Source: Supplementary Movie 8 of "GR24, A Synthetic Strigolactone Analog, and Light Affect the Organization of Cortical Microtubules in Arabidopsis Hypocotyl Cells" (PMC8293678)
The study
The authors grow wild-type (Col-0) and max2-1 (strigolactone-insensitive signalling mutant) Arabidopsis seedlings in light/dark cycles or in darkness, with the synthetic strigolactone GR24, the strigolactone biosynthesis inhibitor TIS108, or solvent alone. They measure hypocotyl growth and the organization and dynamics of cortical microtubules.

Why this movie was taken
It is one of a set of eight covering both genotypes and all treatments. It shows hypocotyl epidermal cells of a dark-grown max2-1 seedling, about 4 days old, grown on 3 µM TIS108. Green is GFP-MBD, a marker that binds along microtubules. Single panel, live structured illumination microscopy (SIM). The printed clock runs from 0 to 291 s over 24 frames, so about 12.7 s apart if evenly spaced (the paper states about 0.4 frames per second for acquisition). Scale bar 10 µm.

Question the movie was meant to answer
How do individual or bundled cortical microtubules grow, shrink and switch between the two over about 5 min in max2-1 cells treated with TIS108?

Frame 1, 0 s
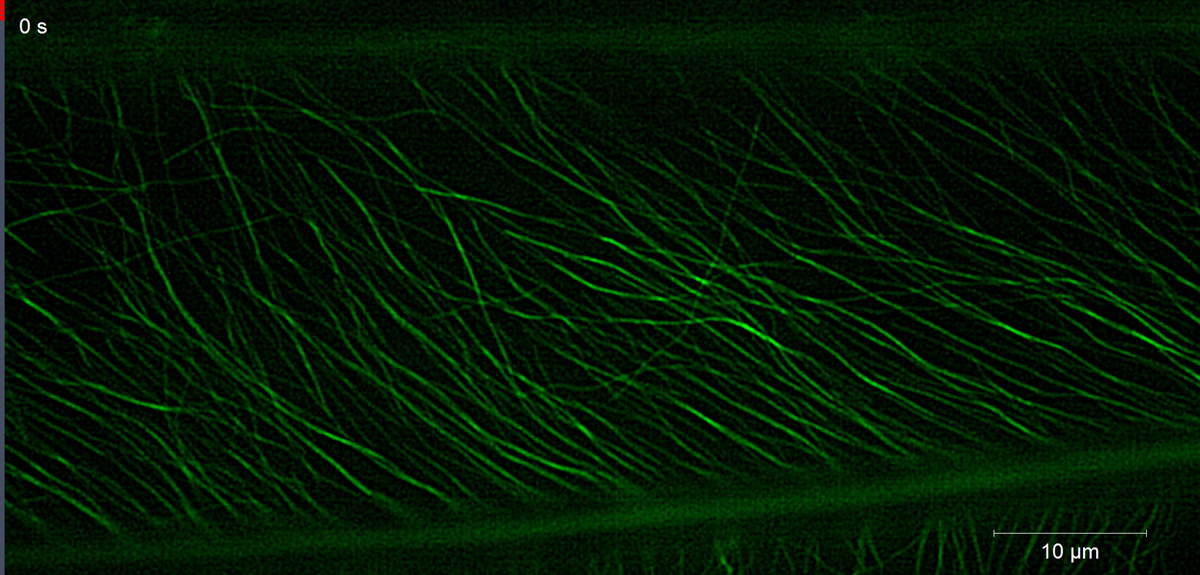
This epidermal cell carries a cortical microtubule array just beneath its outer plasma membrane, made visible by GFP-MBD bound along the polymer. Cortical microtubules are known to guide cellulose synthase, so their orientation helps set the direction in which the wall yields as the hypocotyl elongates. The array is normally remodelled by growth and shrinkage at the ends, mainly the plus ends, by branched nucleation, severing, and bundling at shallow encounters. MAX2 is the F-box protein through which strigolactone signals, and karrikin-type signals also use it. In max2-1, TIS108 lowers strigolactone synthesis in a plant already unable to respond, so the movie probes microtubule turnover with both steps blocked.

At the start the array is dense and mostly oblique to the cell's long axis, with near-parallel microtubules running from one side wall to the other. Order is looser toward one end, where microtubules cross at steeper angles. Brighter stretches in the close-up probably mark bundles, while the faint filament crossing the main alignment is probably a single microtubule or thin bundle. The adjacent cell's visible strip holds more transverse microtubules, so orientation differs between neighbours. A single frame cannot show which ends are growing or shrinking.

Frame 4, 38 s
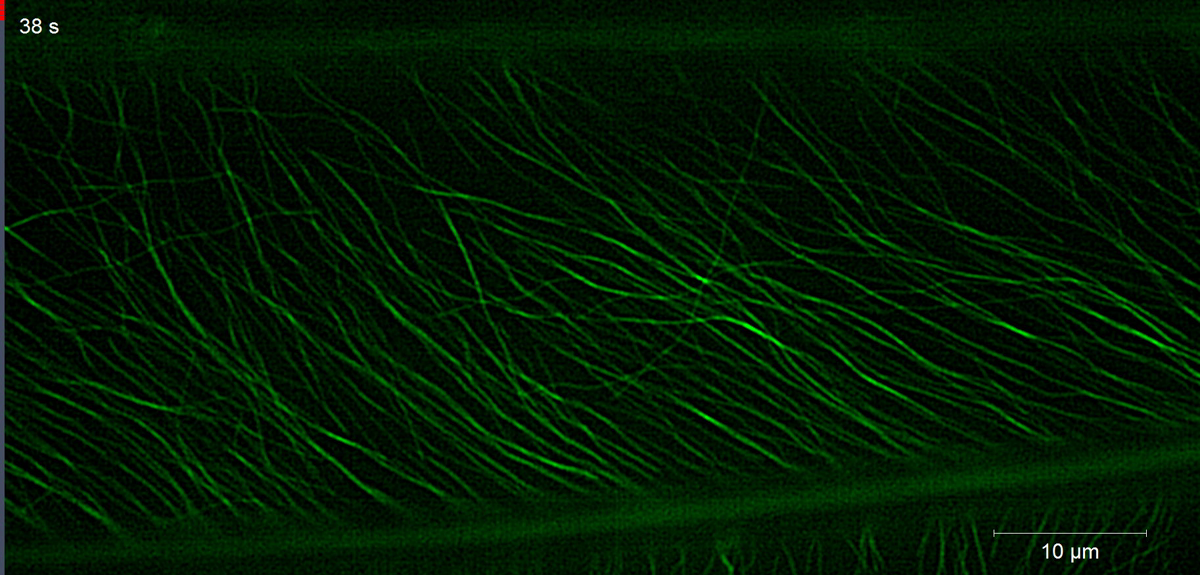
Microtubule ends grow and collapse at the same time while the array's overall oblique order stays put, so this max2-1 cell with TIS108 keeps turning over polymer within a stable framework. In the middle of the cell, one obliquely aligned microtubule extends its free end toward the more loosely ordered end of the cell by roughly 3-4 µm in 38 s, about 5-6 µm/min, as tubulin addition at a plus end would produce, although sliding cannot be fully excluded. A nearly longitudinal microtubule in the looser region also lengthens by almost 3 µm, crossing the oblique ones rather than stopping or turning to bundle.

Nearby, two other nearly longitudinal microtubules undergo what is most simply catastrophe. A bowed one loses about 5 µm between 13 and 25 s, and most of the rest by 38 s. A straighter one, intact until 25 s, loses about 4 µm by 38 s. These losses run at about 17-24 µm/min, several times faster than growth. The brightest bundles and the thin crossing filament in mid-cell persist, though bundles can keep their position while their member microtubules exchange.

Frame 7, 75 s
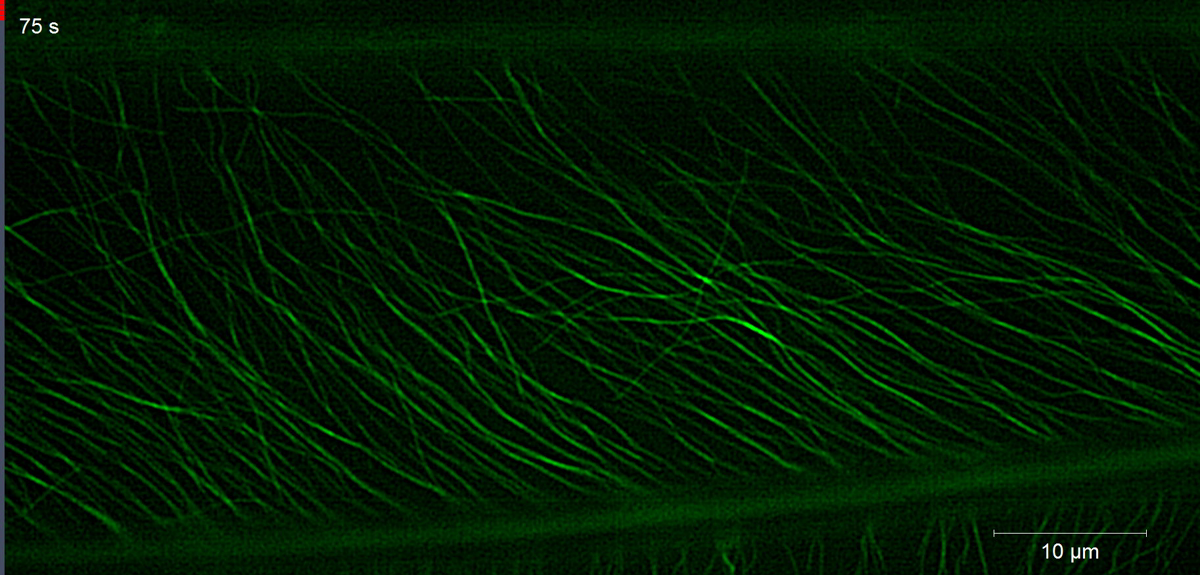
Shrinkage continues alongside slow growth, and it now reaches mid-cell, so microtubules in this max2-1 cell keep switching states even with TIS108 present. In the looser region, the straighter, nearly longitudinal microtubule already collapsing loses a further 6 µm or so by 50 s, about 30 µm/min, and is gone by 63 s. In mid-cell, a curved tail about 4 µm long disappears beside the lower end of the thin crossing microtubule by 50 s; since that lower end stays, the tail was probably a separate, overlapping microtubule. The crossing microtubule then loses about 3 µm from its upper end between 50 and 63 s, near 14 µm/min, and stops, which fits catastrophe followed by a pause.

Meanwhile a new discordant microtubule end appears in mid-cell and advances about 1 µm from 63 to 75 s, crossing its oblique neighbours. The long, nearly longitudinal filament from the looser region keeps extending at about 5-7 µm/min. The bright bundles hold their positions, so the visible turnover falls mainly on unbundled, discordant microtubules.

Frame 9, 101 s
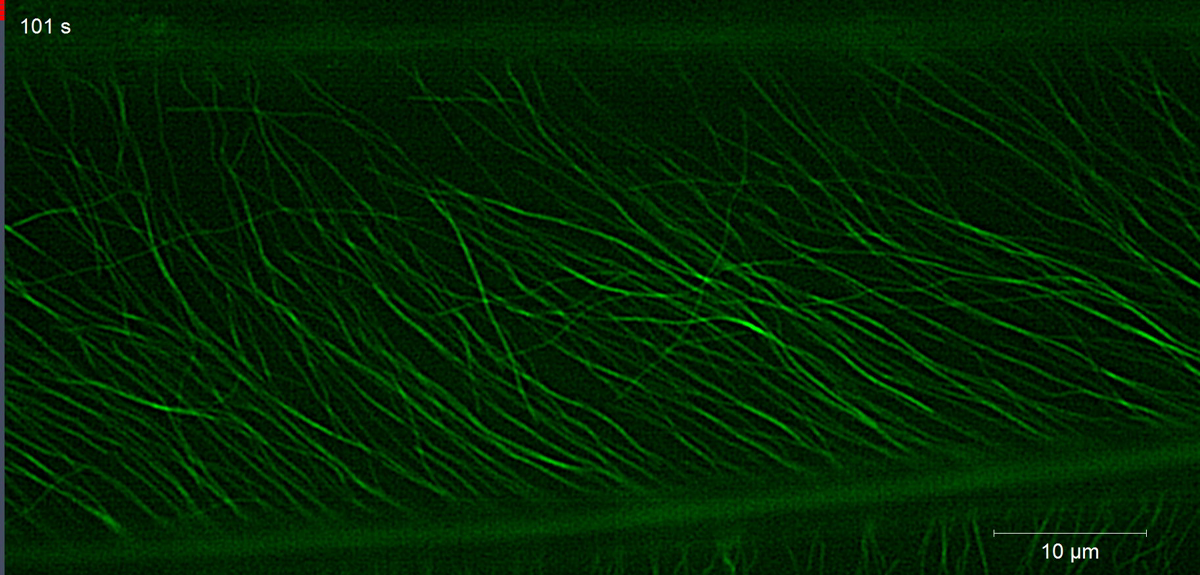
Growth dominates the clearest changes in this interval, with several discordant microtubules adding polymer while the oblique array keeps its direction. In mid-cell, the steep filament crossing the main bundles lengthens at its upper end by about 2.5 µm in 26 s, near 6 µm/min, which fits continued plus-end polymerization. If this is the end that shrank earlier, it has been rescued, but I cannot confirm its identity. Two nearly longitudinal microtubules near the upper side wall also extend toward the looser end, by only about 1-1.5 µm, so growth rates differ or include pauses.

In the looser region, the lower stretch of a steep microtubule seems to disappear by 88 s, probably another rapid shortening, although crowding hides its exact end. Neighbouring ends therefore appear to switch independently rather than in a cell-wide wave. The main bundles keep their paths; their brightness varies along with the whole image, so it does not show bundling or unbundling.

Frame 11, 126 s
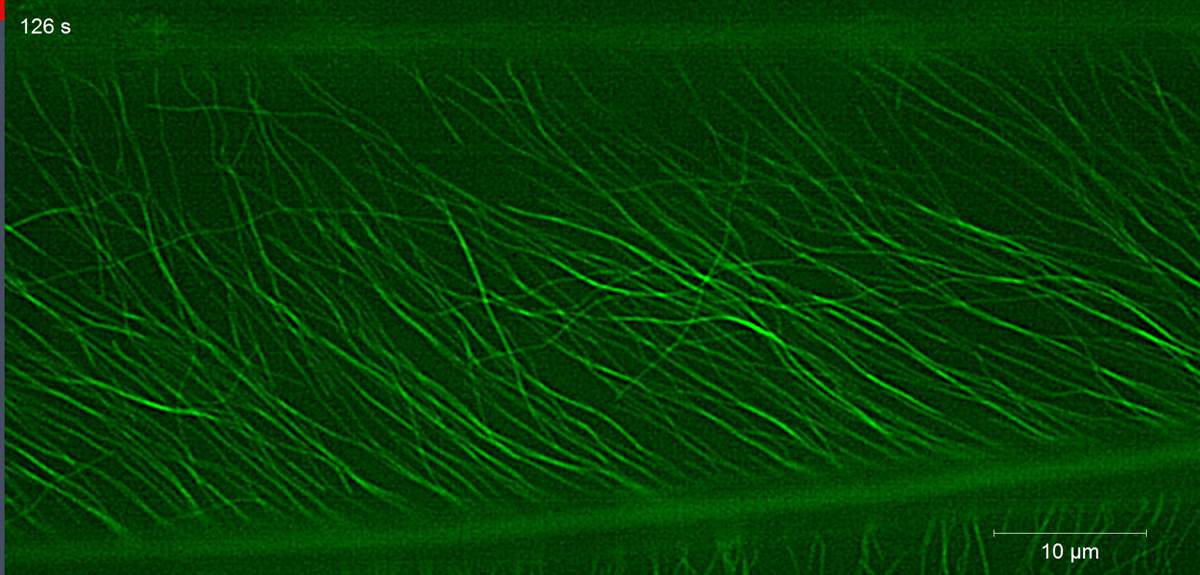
A nearly longitudinal microtubule beside the upper side wall switches from growth to catastrophe, while its neighbour keeps growing. Having lengthened steadily until 113 s, when it spans about 8 µm, it loses about 5 µm from its growing end by 126 s and keeps only a short stub at the other end. That is about 24 µm/min, similar to the collapses seen earlier in the looser region. Rapid loss of subunits from the plus end fits best, though severing or detachment could have helped. The similar filament toward the looser end of the cell advances about 1.3 µm over the whole interval, roughly 3 µm/min, so catastrophe strikes individual ends even under shared conditions.

In mid-cell, the steep filament that had been growing now seems about 1.5 µm shorter at its upper end, while another discordant end extends by about 2 µm. The main oblique array holds. One bright bundle may have lost its upper tip, which would suggest bundled members turn over too, but the raised background at 126 s makes faint ends uncertain.

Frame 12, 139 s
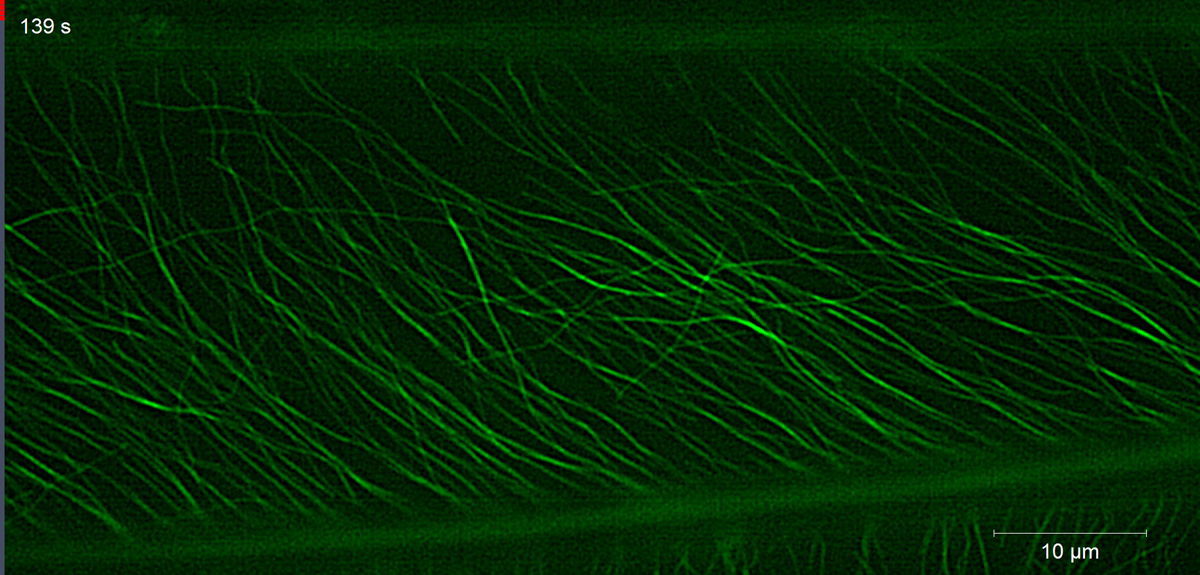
The steep discordant microtubule in mid-cell goes into full catastrophe, so the growth phase that carried it across the main bundles has ended. The slight shortening suspected at 126 s probably marked its onset. Its upper end now loses about 8 µm in 13 s, near 40 µm/min, and stops just above the brightest crossing, while its lower part stays in place. Dimmer background makes faint polymer easier to see, so this loss is real. Rapid plus-end depolymerization fits best. Severing is known to occur at microtubule crossovers in other Arabidopsis cells, so a cut followed by loss of the freed piece remains possible.

At the same time, the nearly longitudinal microtubule near the upper side wall adds about 0.8 µm toward the looser end, near 4 µm/min, so growth continues elsewhere in the same cell. Just below it, a parallel filament about 4 µm long becomes visible; that is too long for one step at the growth rates seen here, so it was probably hidden or off the cortex at 126 s. In the looser region, the bright bundles keep both their paths and visible tips, consistent with bundled ends being paused or turning over slowly.

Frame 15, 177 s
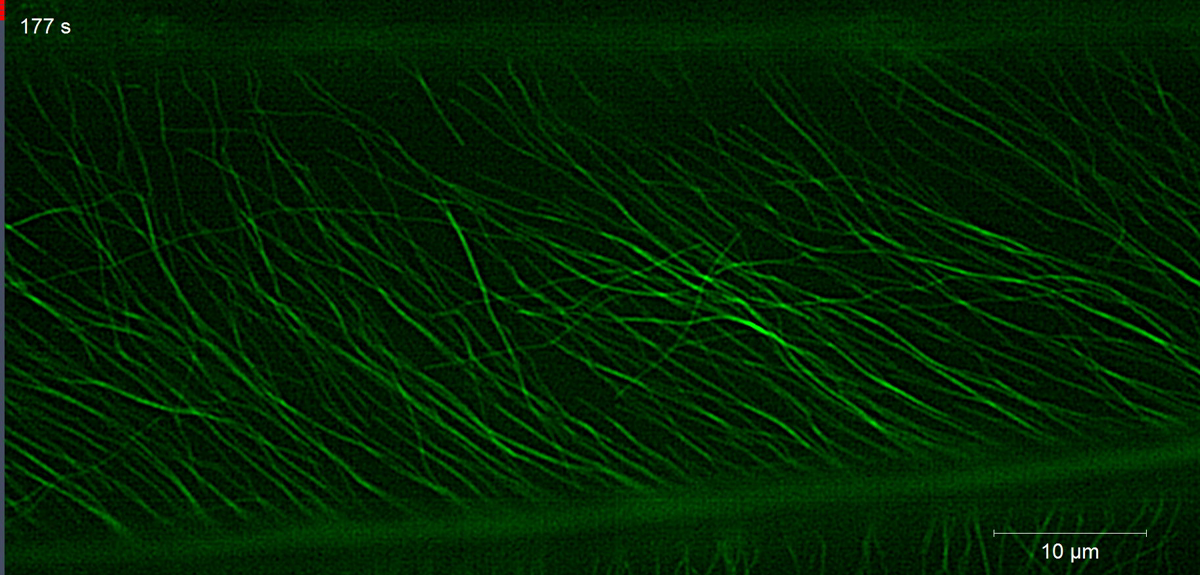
Catastrophe and regrowth both appear in this max2-1 cell under TIS108. Near the upper side wall, the nearly longitudinal microtubule that had been growing toward the looser end reaches a steep microtubule at 151 s, then loses about 2 µm by 164 s and another 5 µm by 177 s, speeding up to about 25 µm/min. Encounters precede most catastrophes in Arabidopsis cotyledon and leaf cells [PMC4715342], so the contact may have triggered it. The shorter filament just below extends about 3 µm over the interval, so polymer is being replaced in the same direction.

In mid-cell, about 1.5-2 µm of polymer grows from the stump of the steep microtubule that collapsed by 139 s. It leans about 25° more toward the cell's long axis than the lost stretch did, so this may be rescue on a new course or fresh nucleation at the stump. Below the main bundles, another discordant end advances about 2 µm by 164 s, near 5 µm/min, then barely moves by 177 s, consistent with a pause. It crosses the steep bundle without turning along it. The oblique framework still holds, so this turnover has not reoriented the array.

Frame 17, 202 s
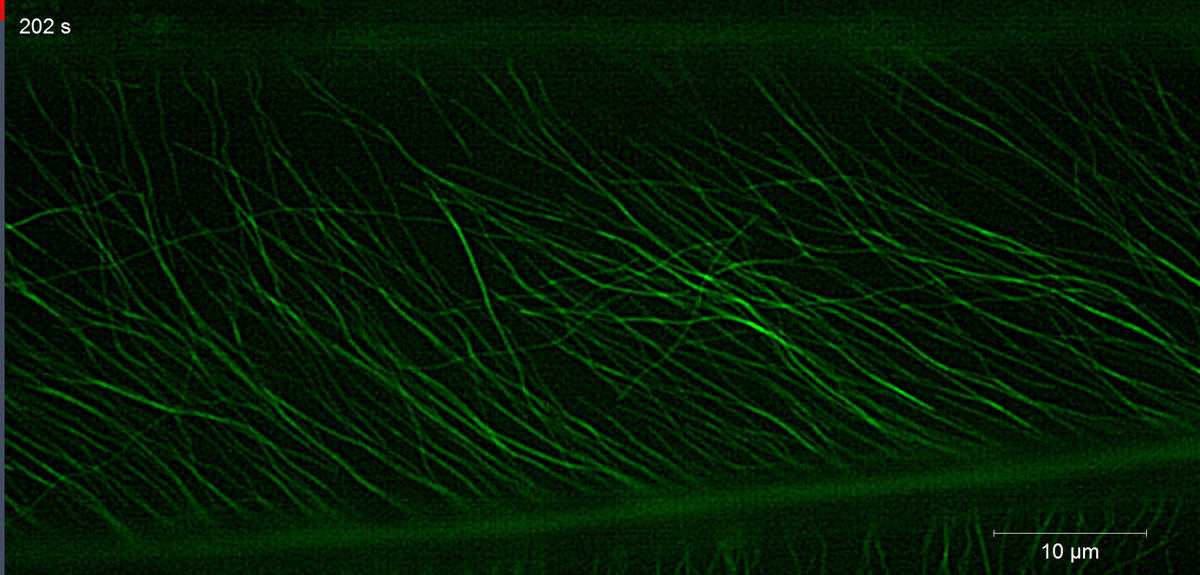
Two nearly longitudinal microtubules near the upper side wall collapse one after the other, while ends elsewhere keep growing. The shorter one had stopped against a steep microtubule by 177 s and vanishes by 189 s, at least 6 µm in 13 s, or about 30 µm/min. The longer one, already cut back, holds until 189 s and then loses about 4-4.5 µm more by 202 s, so shrinkage can pause and resume. For the shorter one, stalling at the contact fits catastrophe induced by an encounter. Beside them, one short microtubule extends about 1 µm into the cell.

In mid-cell, the polymer rising from the steep stump adds about 0.8 µm in each of two successive steps, near 4 µm/min, as expected from sustained plus-end polymerization rather than sliding; growth alone does not separate rescue from new nucleation. A nearly longitudinal microtubule among the oblique ones above it also extends toward the looser end, by about 2 µm. The bright, steep bundle beside the looser region lengthens at its upper tip by roughly 1-1.5 µm, so at least one of its members is probably growing, and bundled ends there are not all paused. The oblique array again keeps its direction despite this local exchange.

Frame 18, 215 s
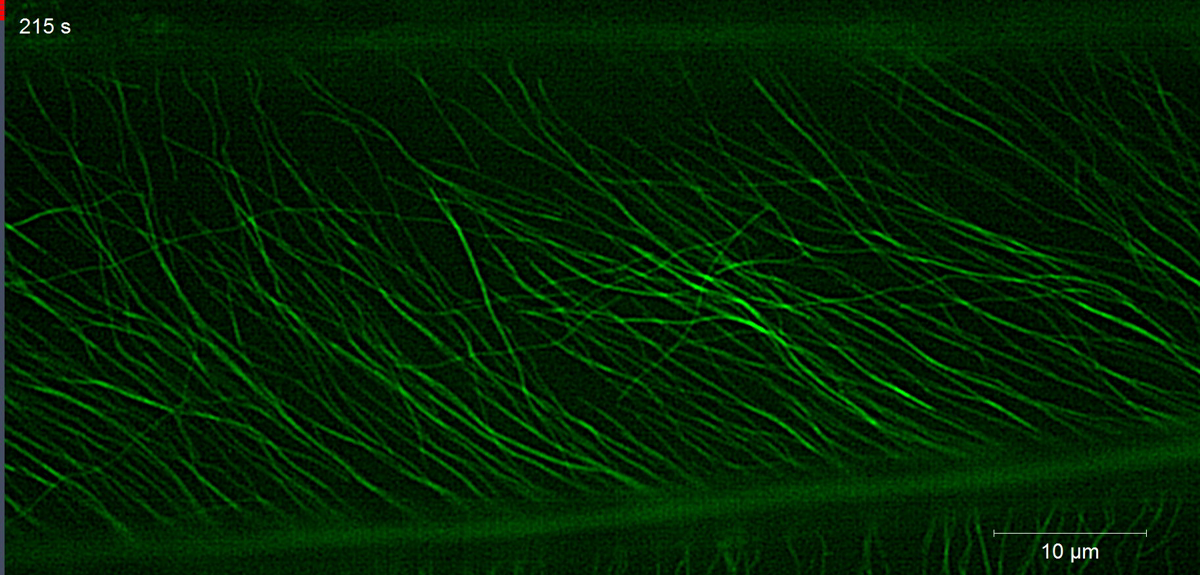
The rescued steep microtubule in mid-cell keeps polymerizing and now reaches one of the oblique microtubules lying above the main bundles, meeting it at nearly a right angle. Its upper end advances about 1.1 µm in 13 s, roughly 5 µm/min, while its lower end stays put, so this is still growth from one end rather than sliding. In other plant cells, steep encounters usually end in crossover or catastrophe, and shallow ones in bundling. This tip has only just arrived and has neither visibly turned nor shrunk, so its fate is undecided.

Near the upper side wall, the short microtubule that was extending into the cell appears to add another 0.6-0.8 µm, so its growth also persists. No long, rapid shrinkage is clear in this interval. The main bundles and their visible tips in mid-cell hold position, consistent with slow or paused ends there, although exchange of microtubules inside a bundle would be hidden.

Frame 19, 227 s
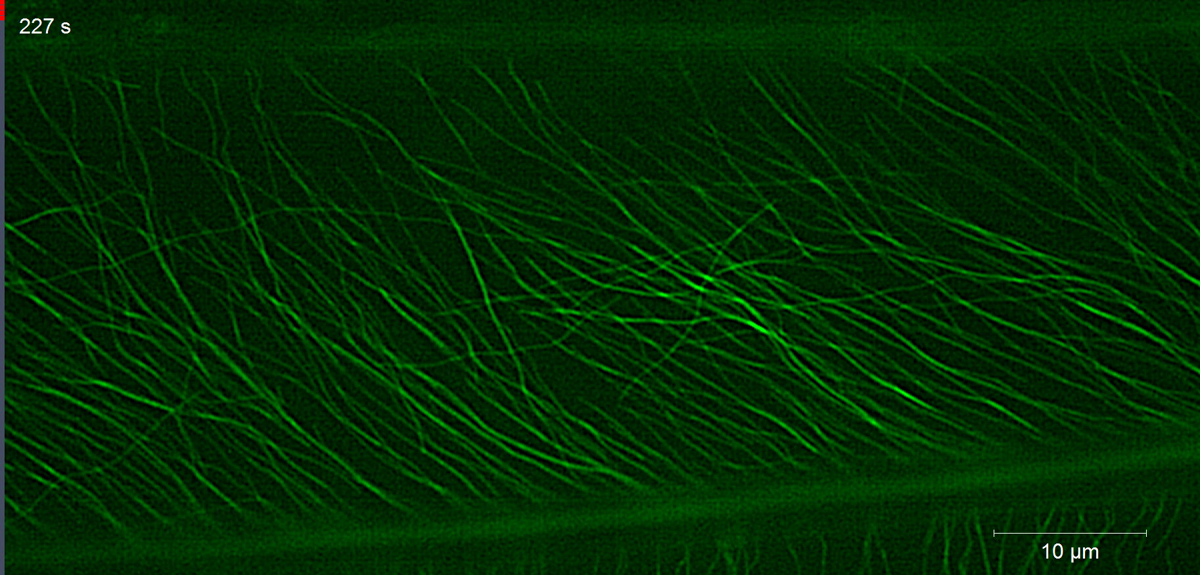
The steep mid-cell microtubule crosses the oblique one without a visible stop: by 227 s a faint tip emerges on the far side, about 0.7 µm beyond where it stood at 215 s, near 3.5 µm/min. It keeps its straight course, so the near-right-angle contact led to crossover, not bundling or catastrophe. In Arabidopsis cotyledon and leaf cells, crossovers also far outnumber encounter catastrophes [PMC4715342]. The growth is slightly slower than in the previous step, but any hesitation shorter than one step would be hidden.

The bright steep bundle beside the looser region loses about 1.5 µm from its upper tip, roughly undoing its recent growth. One or more members have probably switched to shrinkage, so bundling does not fully stabilize these ends. Within the main bundles, a bright stretch dims and a small gap opens where a nearly longitudinal bundle joins it, which could reflect loss or severing of one member, though one frame cannot settle this. The oblique framework keeps its direction.

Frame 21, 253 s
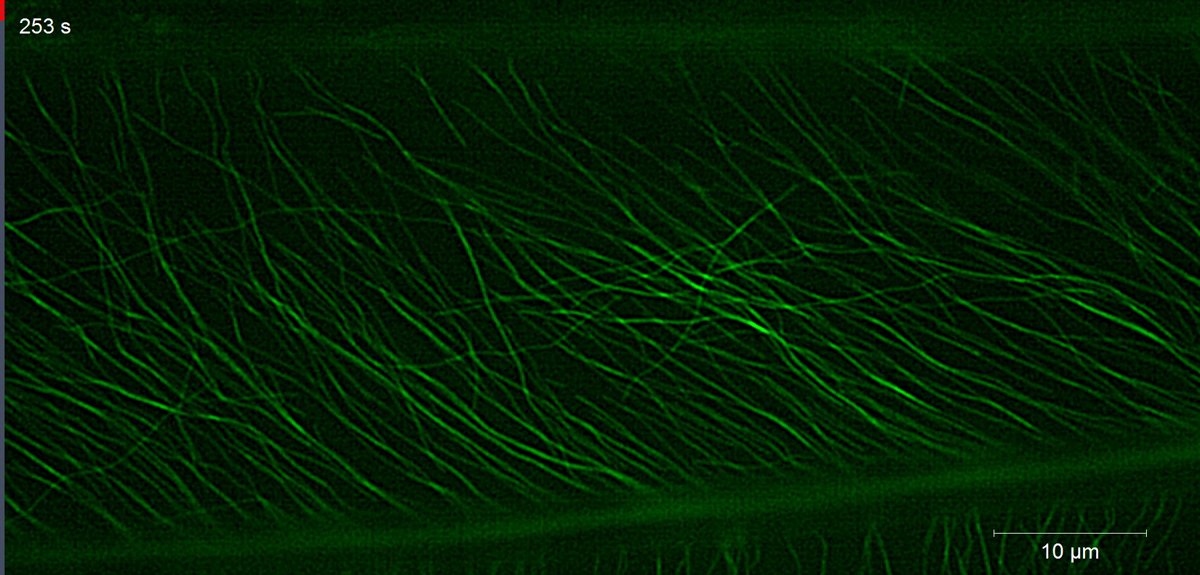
The largest single loss of polymer in mid-cell so far strikes the long, nearly longitudinal microtubule lying among the oblique ones: about 11 µm of it, continuous at 227 s, is gone by 240 s. That exceeds 50 µm/min, faster than the other collapses here, so it probably lost polymer at more than one end, after severing for example, or left the cortex. The steep microtubule just below keeps growing beyond its crossing with the oblique one, adding about 0.6 µm by 240 s and another 1 µm by 253 s, so growth and collapse proceed side by side. Neither microtubule is visibly cut at that crossing, though in other Arabidopsis cells severing can come later at such sites.

Near the upper side wall, the short microtubule extending into the cell switches as well: after meeting a thin oblique microtubule, it loses about 2 µm between 240 and 253 s. Nearby, the nearly longitudinal microtubule that had collapsed by 202 s is regrowing along its old path, adding about 1.5 µm here, which is good evidence of rescue. In the main bundles, the upper part of the brightest stretch fades while the lower part stays bright, so a member may have shortened there, but filament overlap hides its end. The oblique framework holds.

